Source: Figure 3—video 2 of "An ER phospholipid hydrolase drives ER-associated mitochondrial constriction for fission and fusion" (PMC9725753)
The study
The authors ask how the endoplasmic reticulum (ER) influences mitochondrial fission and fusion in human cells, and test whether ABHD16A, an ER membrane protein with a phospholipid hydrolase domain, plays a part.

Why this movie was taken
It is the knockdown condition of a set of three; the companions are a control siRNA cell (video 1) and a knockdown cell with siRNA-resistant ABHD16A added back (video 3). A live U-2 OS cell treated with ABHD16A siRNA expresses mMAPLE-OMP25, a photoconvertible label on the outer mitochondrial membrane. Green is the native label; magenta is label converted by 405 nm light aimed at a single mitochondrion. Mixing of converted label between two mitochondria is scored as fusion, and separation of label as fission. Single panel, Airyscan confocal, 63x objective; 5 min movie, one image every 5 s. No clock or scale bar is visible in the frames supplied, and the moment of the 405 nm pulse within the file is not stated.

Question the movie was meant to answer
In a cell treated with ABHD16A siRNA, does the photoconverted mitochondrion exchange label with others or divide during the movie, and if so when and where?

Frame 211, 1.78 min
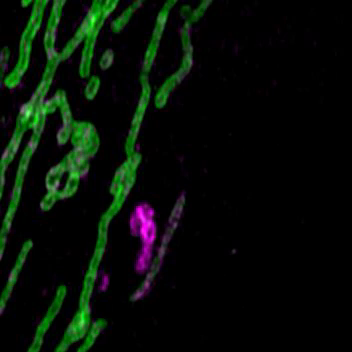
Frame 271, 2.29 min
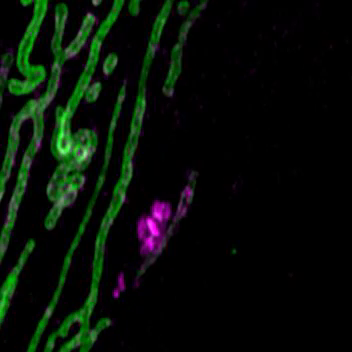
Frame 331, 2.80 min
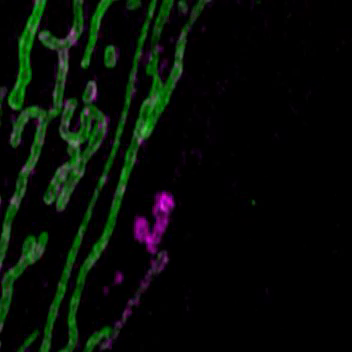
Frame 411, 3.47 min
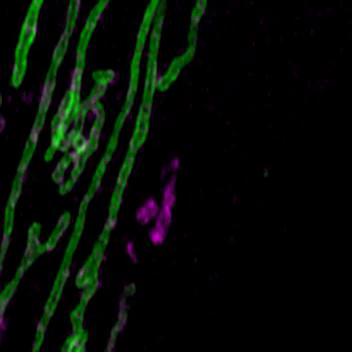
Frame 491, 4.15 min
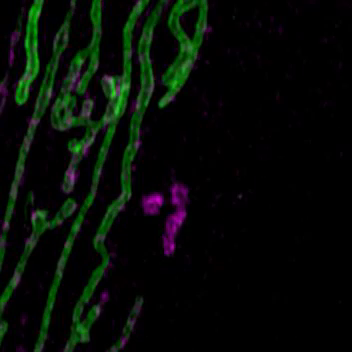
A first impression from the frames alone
One mitochondrion exchanges outer-membrane label with a native tubule soon after meeting it, but not with the cluster it touched repeatedly. Seen: the slender mitochondrion lies along the cluster in several bouts before about 2.6 min without the two equalising. It reaches the native tubule by 2.63 min. My earlier note measured a rise in its native share from about 29% to 51% between 2.88 and 3.05 min, with reciprocal change in the hook, which then draws back by 3.22 min. Established: OMP25 diffuses within a continuous outer membrane and mitofusins join outer membranes. Inference: contact time does not decide fusion here. A later step does, perhaps an ER-marked site, tip-to-tip geometry or the state of the partner. The brief, apparently reversible exchange in a knockdown cell suggests that outer-membrane joining is still possible.

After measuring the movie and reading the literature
Brief membrane joining in a supposed no-fusion cell
In one cell shown as an example of blocked mitochondrial fusion, one thin bystander mitochondrion took up a neighbour's outer-membrane label within about 15 seconds and kept it, although it had lain against a brightly marked cluster for about a minute without visible mixing; which neighbour supplied the label is less certain.

What could not be tested comes first: this is one event in one mitochondrion of one knockdown cell, with no ER or matrix marker, and the thin mitochondrion runs off the frame. Nothing here can show what decides fusion.

Mitochondria that merge their outer membranes let proteins on those membranes mix. This cell lacks ABHD16A, an ER protein the authors link to fusion, and is their printed example of a converted mitochondrion that does not fuse. The first reader claimed that a thin, partly converted bystander swapped label with a native tubule although it had not done so with the converted cluster it lay against.

Uptake of native label is real. With one distinct image every 5 s, the bystander's native share rises from 0.33 (pooled before) to 0.56 (frames 375-405), with separate confidence intervals. Measuring only its far part, away from any overlap with the tubule, the share rises by 0.35 in 15 s; the largest of 21 earlier 15 s changes is 0.11. Native signal doubles. Bleaching cannot do this, and field sharpness is steady. The mixed state persists in 8 of 8 late images, so the exchange is not undone; only the attachment looks brief.

The partner is less sure. The hooked tubule makes a continuous Y with the bystander at frames 355-365 and is apart by 385. Its native share dips from about 0.9 to 0.58 and recovers to 0.75, but against equal patches of other tubules only 1 of 9 frames is unusual. Gradients along the bystander are inconsistent. A partner below the frame edge remains possible. I put real membrane joining at 0.85 and the hook as partner at 0.5.

The cluster did not visibly exchange: its native share only falls, 0.15 to 0.04, through four bouts of optical contact. Its bright label and the bystander's partial conversion are explained by the 405 nm box in Figure 3B. Contact without mixing also occurs once in the control movie, so it is not special to the knockdown. The same kind of measurement picks up the control's obvious fusion, 0.29 to 0.47.

The source paper already reports 21 fusions in 69 depleted mitochondria, and its Figure 2 shows fusion machinery reduced, not absent. Fusion soon followed by separation is known. What is left as new is narrow: the legend's 'no fusion' holds for the arrowed cluster, not the whole field, and the printed times skip the exchange. This is most likely ordinary residual fusion.

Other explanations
1. Exchange with another tubule below the frame edge, not the hook. For: the slender end leaves the field, its native share stays 0.47-0.58 to the end after the hook has gone, and the hook dip is weak. Against: the Y outline and hook dip coincide with the rise. About 0.35.

2. Overlap of hook and slender tip without fusion. For: the tip lies on the hook at 335-345 and the hook's converted signal is already up at 345, before the slender body changes. Against: the rise is seen in the part nearest the far tip, away from the hook. About 0.05.

3. Refocus or differential bleaching. Against: refocus raises both forms; bleaching lowers native share, as in frames 85-345, and cannot double native signal; field sharpness steady. Under 0.05.

4. A native tubule sliding along the slender body. Against: no doubled outline; converted signal falls. About 0.05.

5. Slow exchange with the cluster during contacts. Against: the slender body's converted signal does not rise while touching (about 50 to 40) and the cluster's native share only falls. For: the slender native share drifts down from about 0.55 to 0.33 over this time; I attribute this to native label bleaching faster, but a small leak is not excluded.

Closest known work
Nearest: PMC9725753 (source, opened). Same cell and probe; residual fusion after knockdown reported as totals (21 events in 69 mitochondria). New: only this one event's time course, in a cell printed as a no-fusion example.

PMC3359327 (opened): fusion soon followed by fission is common in HeLa and mouse fibroblasts; it also describes earlier transient fusion work with partial exchange of integral membrane proteins. Differs: mainly shape-based tracking, no ABHD16A knockdown.

PMC3981180 (opened): contiguous mitochondria can equalise membrane potential without matrix mixing; cites Liu et al. 2009 kiss-and-run. Differs: matrix label and pH, not an outer-membrane protein.

Liu et al. 2009 is known only through these papers; the search tool did not return it. PMC10052876 (not opened): fission and fusion proteins at tips and branch points.

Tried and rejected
- Bleaching, refocus and repeated frames as the source of the native rise: rejected.
- Overlap at the junction as the source: rejected with the far segment.
- Hook dip against same-size windows on other tubules: went mostly against a strong reciprocal claim; 1 of 9 frames at 3.4%.
- Label gradient from the contact end: positive at 365 (p=0.02) and 405, not significant at 355 and 395, negative at 375-385; not usable.
- Pooled frames 415-425 fall back to 0.445 (5 bins); later frames 0.47-0.58.
- The path trace slipped into the cluster at frames 235, 265 and 275, so these were dropped from the far-segment test.
- Knockdown specificity of contact without mixing: against, since a converted oval in the control touched the converted rod at frames 475-495 and left with its native share unchanged, 0.19 before and 0.16-0.21 after, against 0.27-0.34 in the rod.
- Rescue movie: two converted pieces merge early (area 1125 to 1708 between frames 85 and 95), which may be touching in part; the late contact comes too close to the end to test.

